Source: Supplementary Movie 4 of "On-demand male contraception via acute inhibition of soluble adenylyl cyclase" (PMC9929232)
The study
The authors give male C57BL/6J mice a single dose of a small-molecule sAC inhibitor (TDI-10229 or TDI-11861), by mouth or by intraperitoneal injection, and examine their sperm and fertility. sAC is a bicarbonate-regulated enzyme that makes cAMP in sperm.

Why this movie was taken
It is the control of the injection series; companion movies show sperm from inhibitor-injected males. This male received only the vehicle (DMSO:PEG 400:PBS, 1:4:5). Sperm were released from the cauda epididymis, diluted in inhibitor-free, non-capacitating medium and viewed at 37 °C in a 100 µm deep slide on a computer-assisted sperm analysis system. The matching motility data are from 1 h after injection, but the movie description gives no time. There is one panel, labelled 'vehicle'; sperm appear bright on black, with no fluorescent marker mentioned. No clock or scale bar is visible in the frames supplied, and the movie's frame interval is not stated; many frames are repeats.

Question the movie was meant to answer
What movement, if any, do epididymal sperm from a vehicle-injected male show, and how does it vary between sperm?

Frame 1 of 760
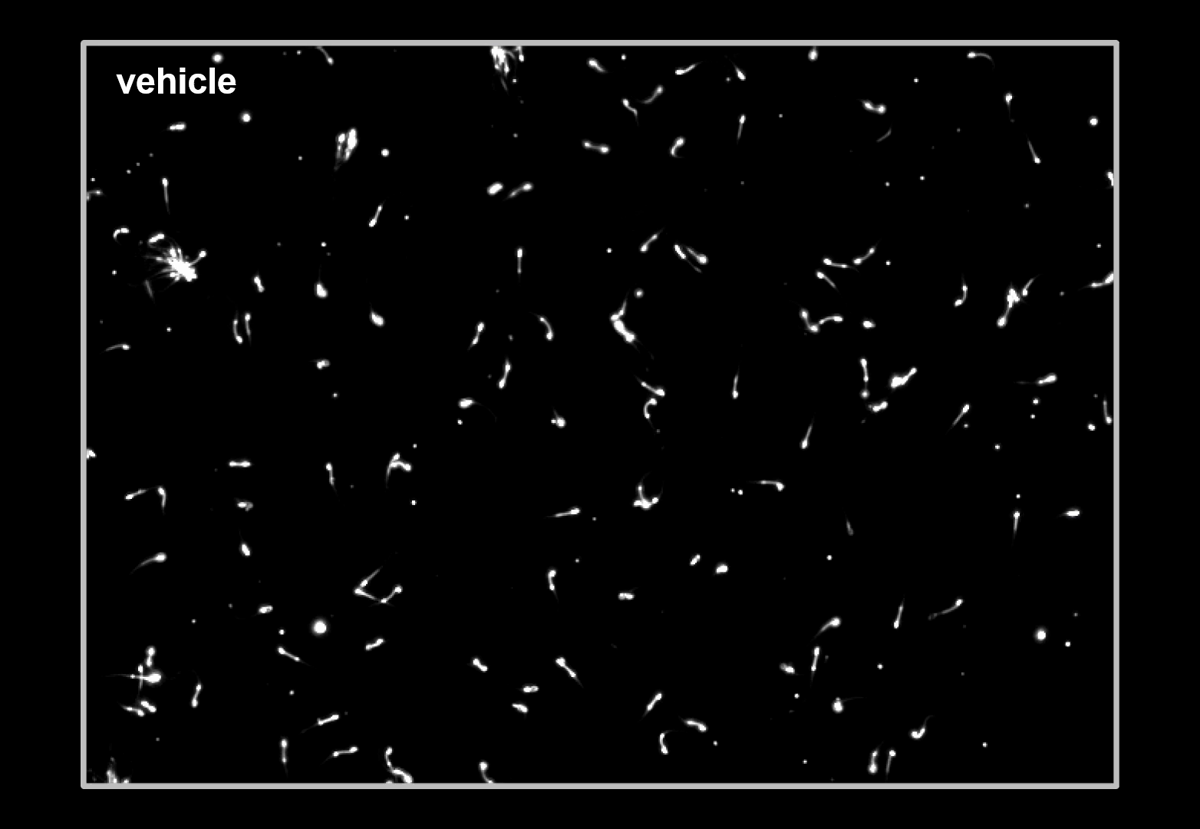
These are mouse sperm just freed from the cauda epididymis, each a motile machine with a compact head, a mitochondria-packed midpiece and a long flagellum. Dynein motors slide the axoneme's microtubules against one another to bend the tail, using ATP. From other work, bicarbonate and calcium stimulate sAC to make cAMP; cAMP activates protein kinase A, which raises beat frequency and supports progressive swimming. Sperm are stored largely quiescent in the cauda and begin swimming when released and diluted. This male received vehicle only, so sAC should be uninhibited, and the movie tests how sperm move before capacitation, the baseline for the inhibitor-injected males.

Here the sperm are mostly dispersed as single cells, pointing in all directions. Some flagella are straight and others arched, which would fit different beat phases, but one frame cannot separate a beating tail from a still, bent one. Many cells have a second bright spot behind the head, possibly a cytoplasmic droplet or the end of the midpiece; the thin distal tail is faint or unseen. One cluster has its cell bodies packed together with tails fanning outward, probably agglutinated sperm, and a few others lie in pairs or small groups. The small round specks are probably debris or detached droplets.

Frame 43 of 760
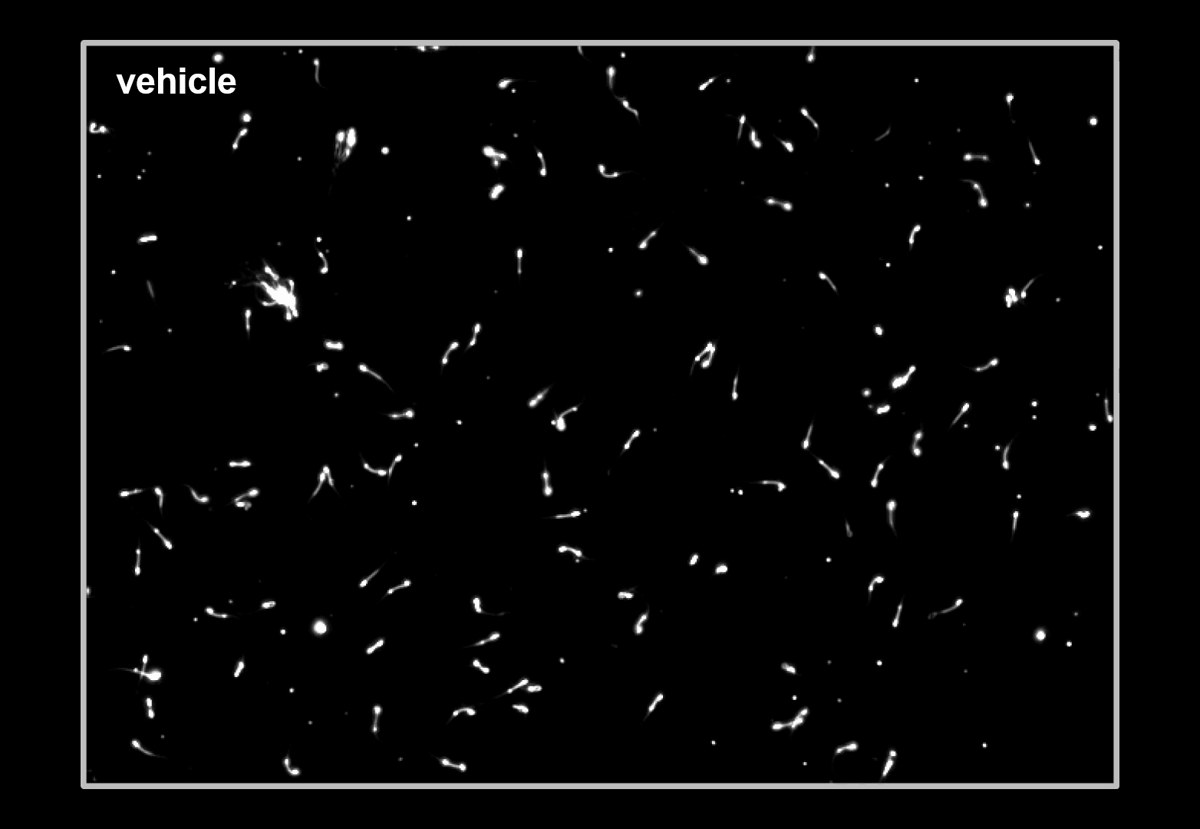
Many of these sperm are actively swimming: dynein-driven flagellar bending carries them head-first to new positions, and their proximal tails switch between arched and straighter shapes along the way. This fits intact ATP supply and sAC-dependent activation, although the movie does not measure cAMP. Others stay put among equally stationary specks, so bulk flow cannot explain the travel. The immobile cells may be dead, damaged, stuck to the glass or not activated.

Near the cluster, one of two side-by-side sperm swims away while its neighbour remains, so that pair was probably a chance encounter rather than an attachment. The cluster itself advances fairly steadily, packed heads leading and tails trailing and rearranging, so its members are probably alive and pushing together. A smaller group with aligned heads barely shifts. Without a known frame interval, beat frequency and speed cannot be read here.

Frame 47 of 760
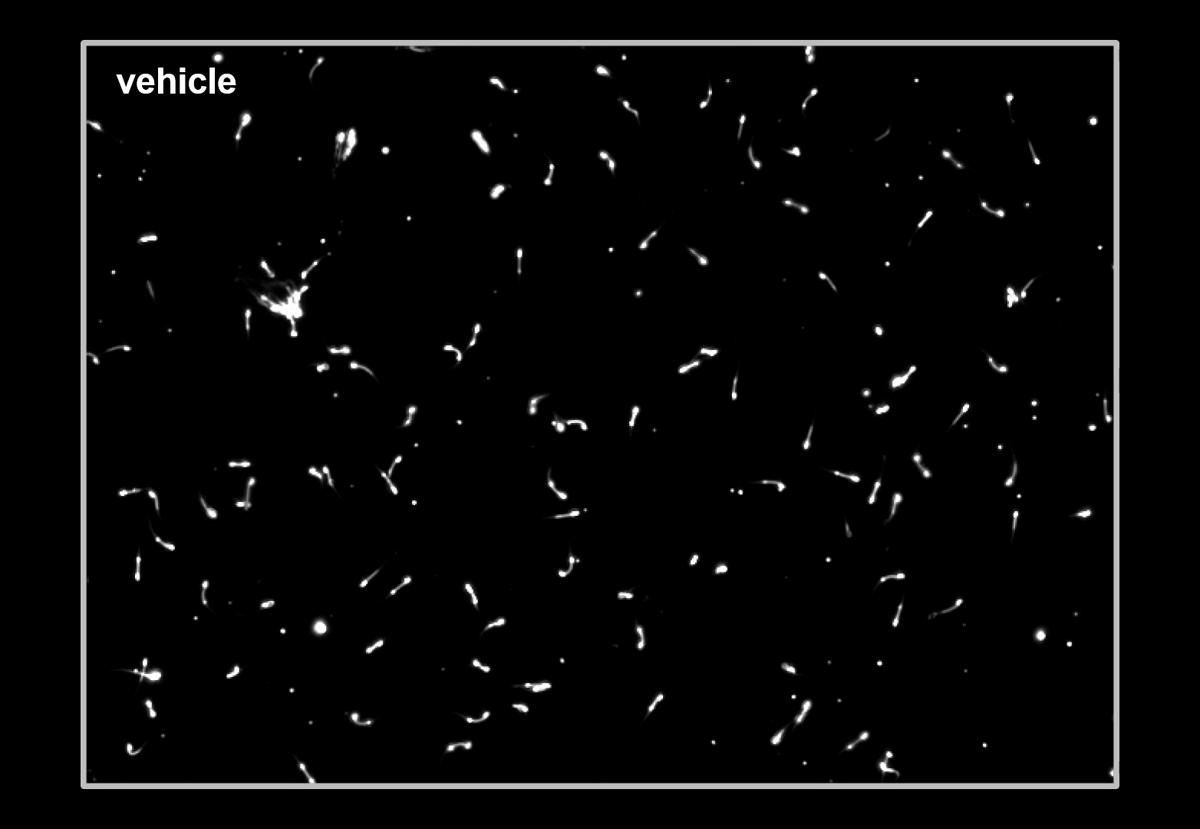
Bending of the flagellum alternates within single cells over this short step, which is the dynein-driven beat itself. One sperm beside the cluster swings its tail from nearly straight to an arc on one side, then to an arc on the other, while its head sways sideways and gains only a little ground. Another cell lower down swings its body through a wide angle with little net travel. Both show active beating that is inefficient as forward swimming over this interval, so motility here varies in degree and is not simply on or off. Some neighbours remain fixed and unbent.

The cluster is looser than a solid clump: one leading sperm pokes further out in front, one at the rear edge separates slightly from the rest, and the tails splay apart. Independently beating members probably pull against weak adhesion or entanglement. A free sperm also swims in toward it, but contact is not established. The smaller aligned group still barely moves.

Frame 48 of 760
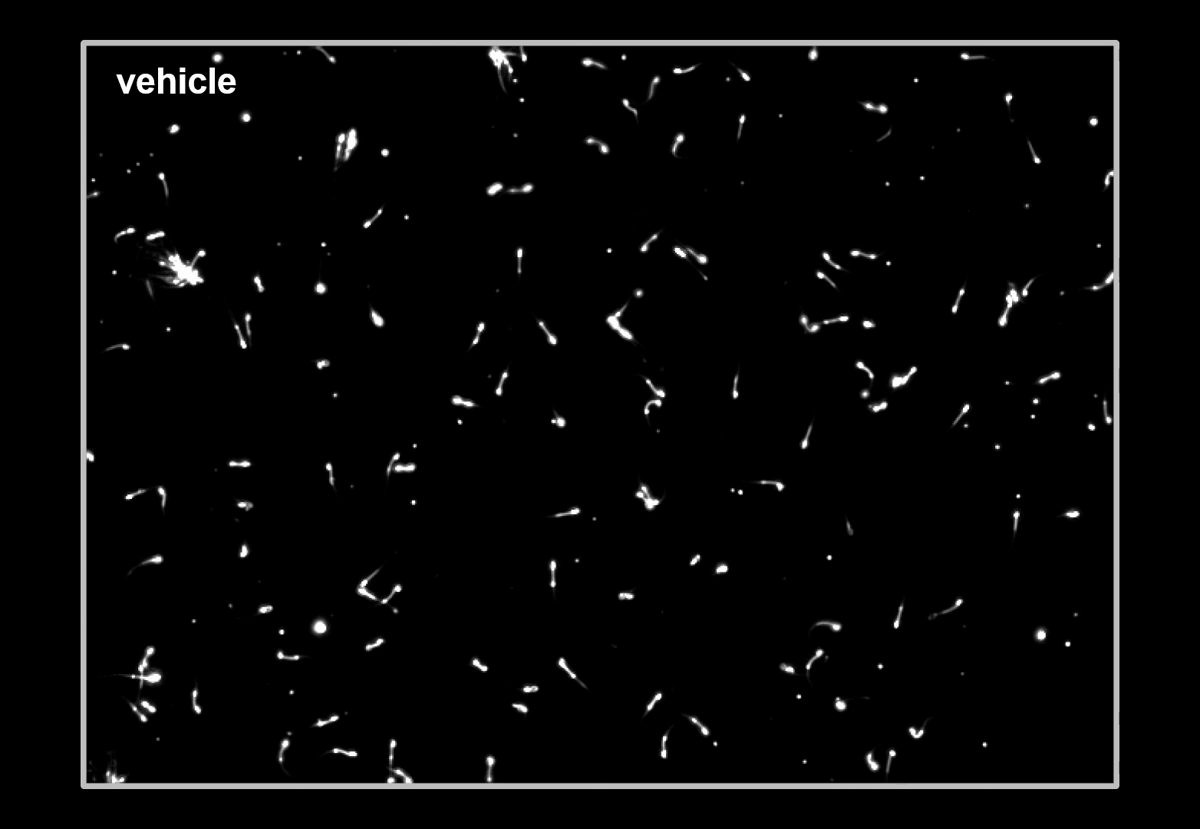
The sperm have probably not done anything new here; the recording appears to have restarted. The cluster lies far back toward its own tails, although its flagella had been driving it head-first, and free sperm across the field change places in one step, far more than the beating seen between recent frames. The side-by-side pair whose one member swam away is together again beside the neighbour that had stayed. A flow strong enough to carry the cluster back should also have swept away loose specks, yet many specks, the smaller aligned group and the immobile sperm hold their positions.

Read as the two ends of one short clip, the step still separates the population: somewhat more than half of the sperm-shaped bodies, and the cluster, changed place by flagellar propulsion, while the rest, nearly as many, stayed put, probably stuck, damaged or inactive. Later passes would then be the same cells replayed, not evidence that motility is sustained.

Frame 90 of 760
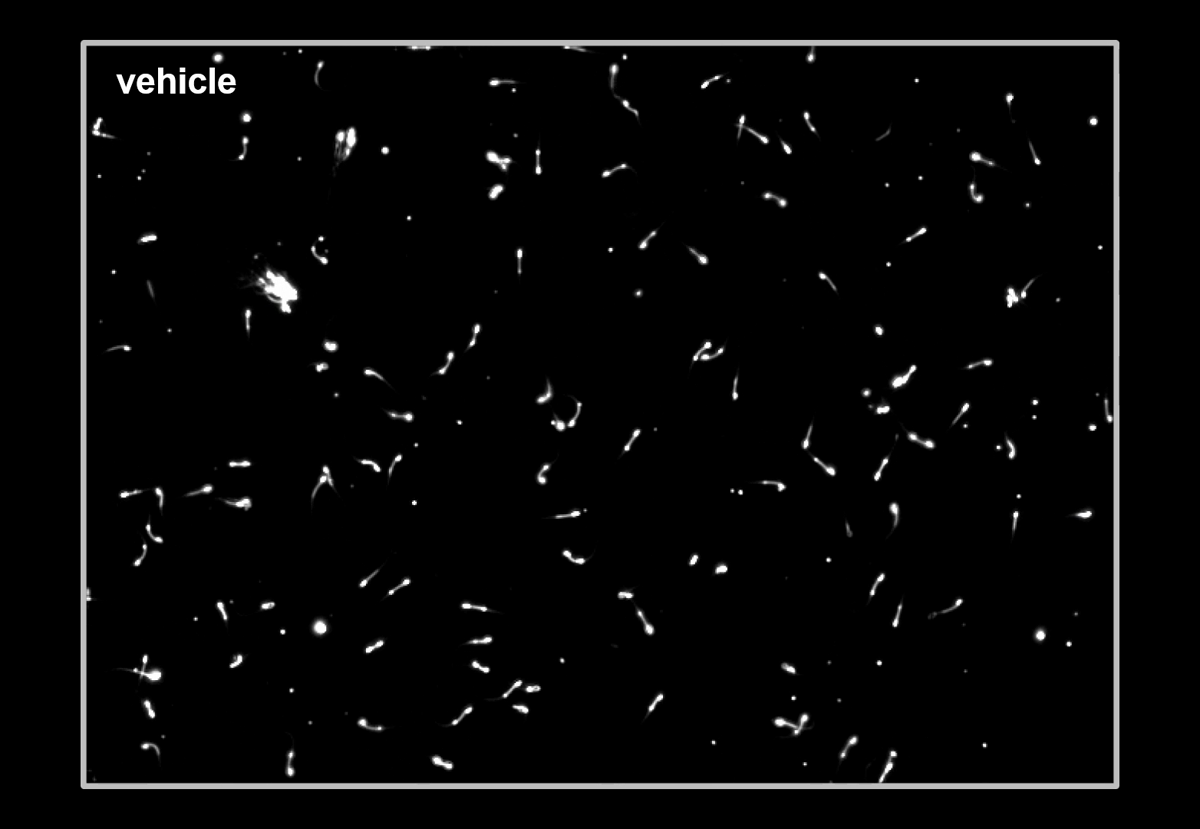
Flagellar beating again carries these sperm head-first, and their yields differ widely. The partner leaving the side-by-side pair keeps a fairly steady, nearly straight course while its tail alternates between straight and arched. Its opposing bends probably roughly balance, giving the progressive swimming expected before capacitation. A sperm ahead of the cluster bends into tight arcs but advances more slowly. Another below it drifts only slowly, appearing round, then elongated, then round again, probably as it tilts in the deep chamber, so its true path may be underestimated.

The cluster progresses at a fairly even pace and reaches a sperm that had been stationary in its path. That cell can no longer be distinguished, so overlap and adhesion are both possible. Several solitary sperm and the small aligned group stay put throughout.

The same pair separation and cluster advance recur, supporting the restart reading: this is probably a replay, not further evidence of endurance.

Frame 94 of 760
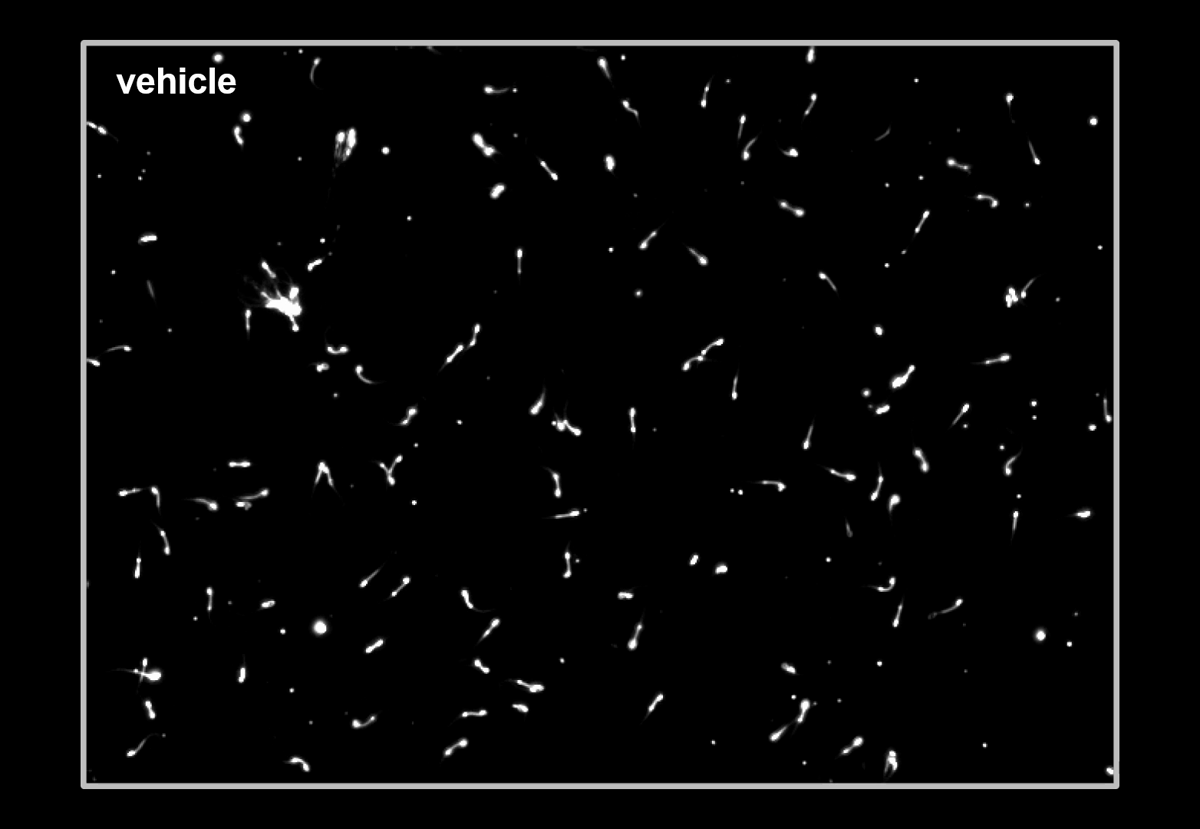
Flagellar beating inside the cluster has turned a compact bundle into an open fan. Over this brief interval one body splays out at the rear, another projects beyond the front, and the bases between them stay massed as the whole cluster creeps onward. Probably its members beat out of phase, so their forces partly cancel while tangled tails or weak adhesion keep them together. The projecting cell is probably a member, because a body was already swinging from that leading edge while the sperm in the cluster's path still lay in its own place; adhesion to the overrun sperm is therefore unproven.

The sperm just ahead of the cluster swings from an arc through straight to a slanted posture, its head sweeping across the swimming path with modest advance. The slow cell below it changes from round to elongated to bowed, as expected if it combines bending with tilting or rolling.

The small aligned group keeps its heads fixed while a longer stretch of faint tail becomes visible; weak beating or a focus change could explain this. Several solitary sperm remain in place, so the mixed motility persists.

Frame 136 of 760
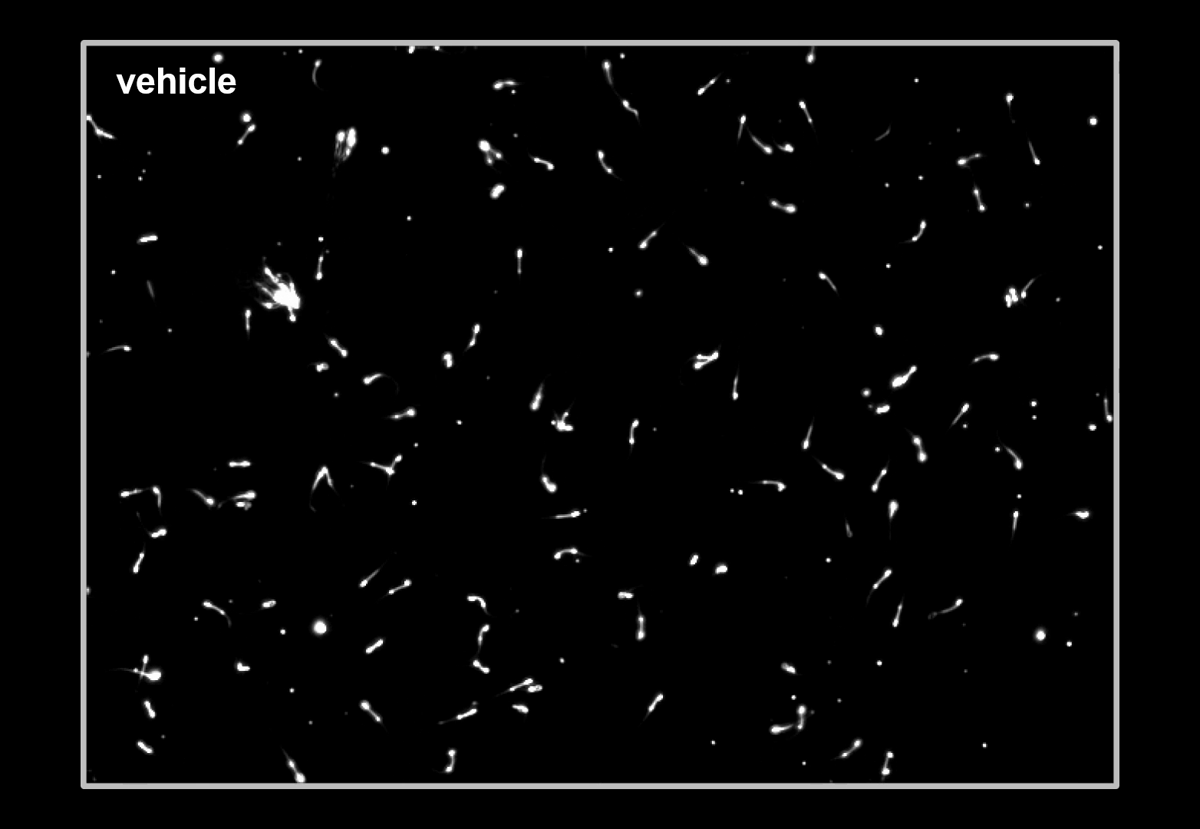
The cluster has not swum backward: it dropped far back just after the previous frame and then advanced head-first again, so the recording probably restarted once more, and this third pass says nothing about endurance.

Within the pass, the cluster's flagella again drive it onto the sperm that had been fixed in its path, whose outline then disappears among the massed heads. The body that projects at the cluster's lower front and moves on with it is probably a member rather than that sperm: it was already swinging from side to side at this edge while the fixed sperm could still be recognised in its original place. Its repeated swings are flagellar bending by a cell held near its base. Whether the fixed sperm was caught or only overrun therefore stays open.

The sperm ahead of the cluster keeps turning its body widely with modest net advance, whereas the one leaving the side-by-side pair covers much more ground and probably ends up beside another fixed sperm, forming a Y that could be contact or mere crossing in depth. Fixed sperm lie beside swimmers in the same medium, so their immobility probably reflects the individual cell's condition or attachment.

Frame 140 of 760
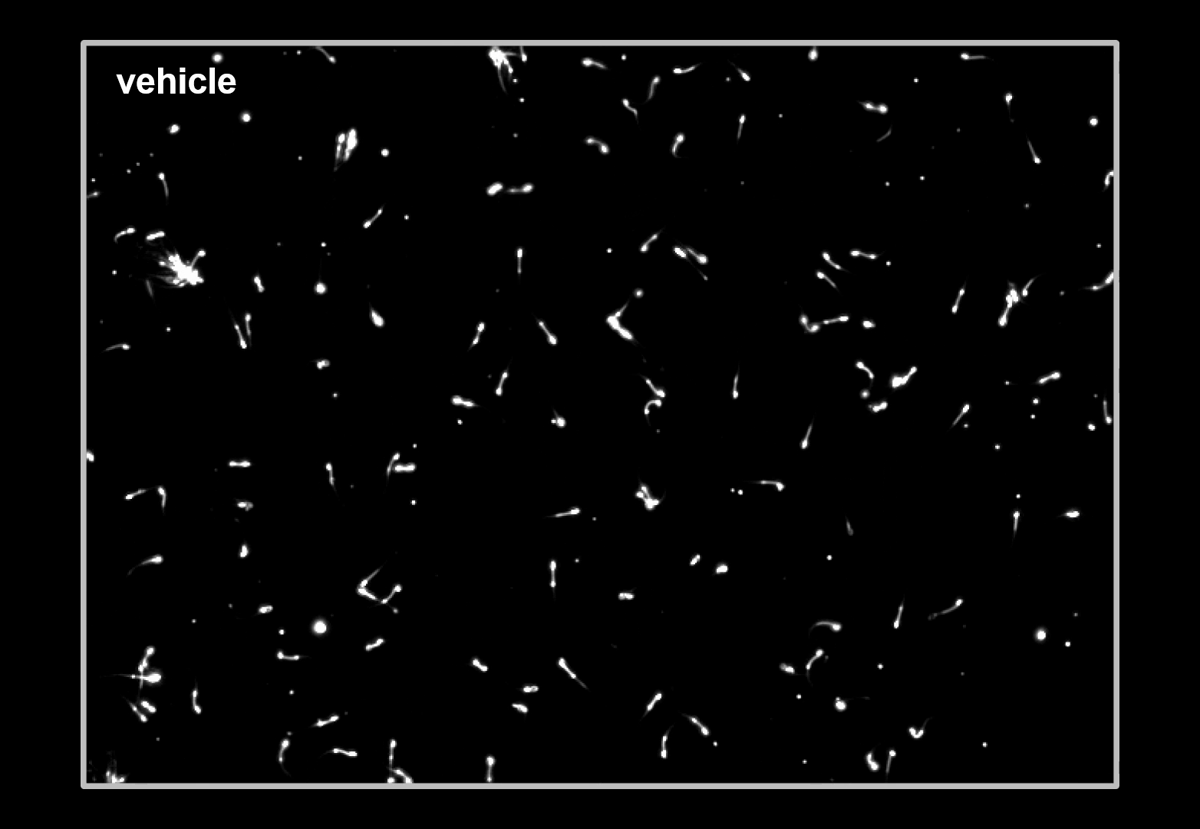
Just before the restart, flagellar beating is still reshaping the cluster. Its massed heads creep forward and the body projecting at the lower front moves along with them, as a cluster member should; it swung out there before the fixed sperm was reached, so its advance does not show that this sperm was captured. At the rear another body splays outward, as expected if loosely held members beat out of phase.

Free sperm show the same beat: the one ahead of the cluster folds from nearly straight into a U with little advance. A cell that looked round lengthens until it abuts a fixed neighbour, probably by tilting back into the viewing plane. The swimmer in the Y swings its body about its partner, so it remains active, but contact is still unproven.

The cluster's backward jump and the reunited pair then mark another probable restart, not reversed swimming. The sperm in the cluster's path appears free again through replay, not release, while the small aligned group and several immobile sperm keep their places.

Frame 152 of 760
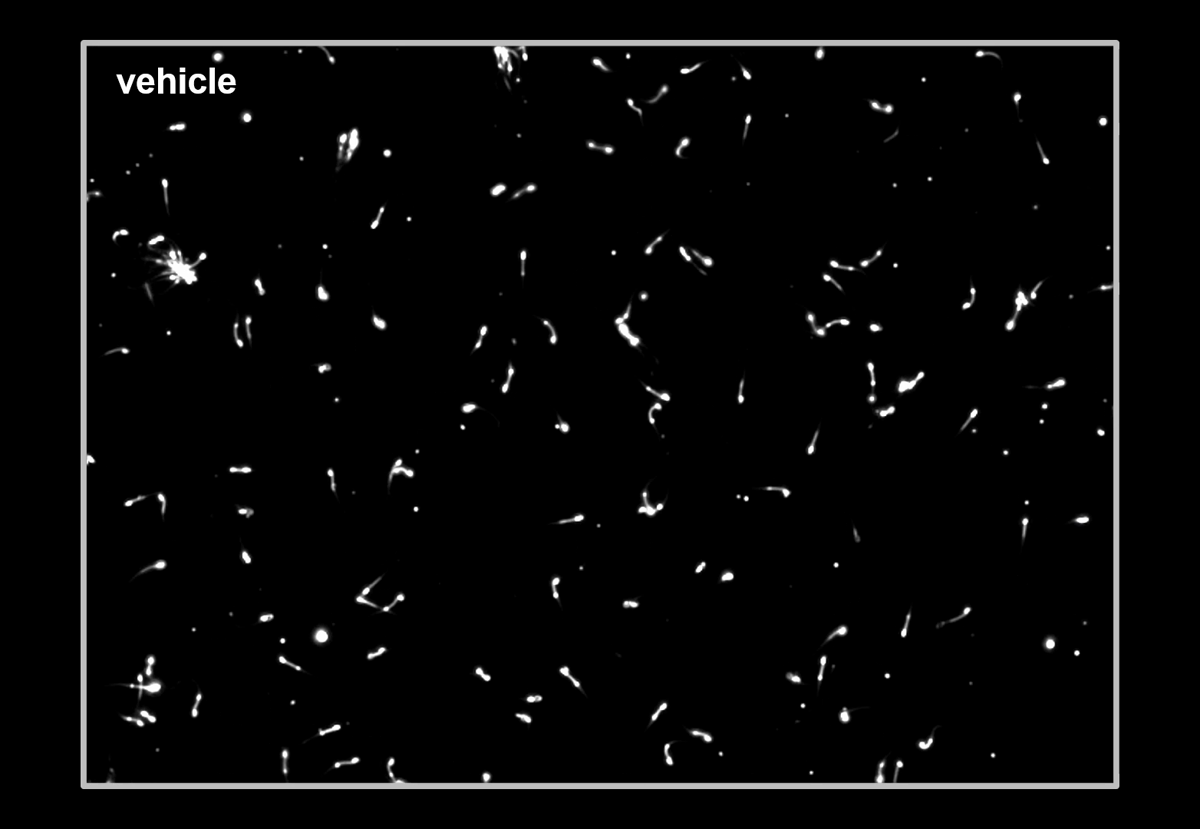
Before another probable restart, dynein-driven beating separates the side-by-side pair and drives the cluster head-first while its fan narrows into a bundle. That narrowing suggests the members' flagella are only loosely held and come transiently into line. In the middle of the field, two overlapping sperm form a V, then an X, and one then draws clear, so their overlap was probably a crossing or weak contact rather than firm agglutination. Nearby, several straight sperm keep both place and posture, as expected of dead, stuck or unactivated cells.

The cluster then drops back as an open fan and the pair reunites, before the cluster reaches the sperm in its path; this pass is shorter than the earlier ones. Swimmers return close to their previous places but with some tails bent differently, fitting a nearby moment of the beat cycle. Fixed sperm and specks spread apart slightly together, which indicates a small rescaling, not migration or flow. Sustained motility remains untested.

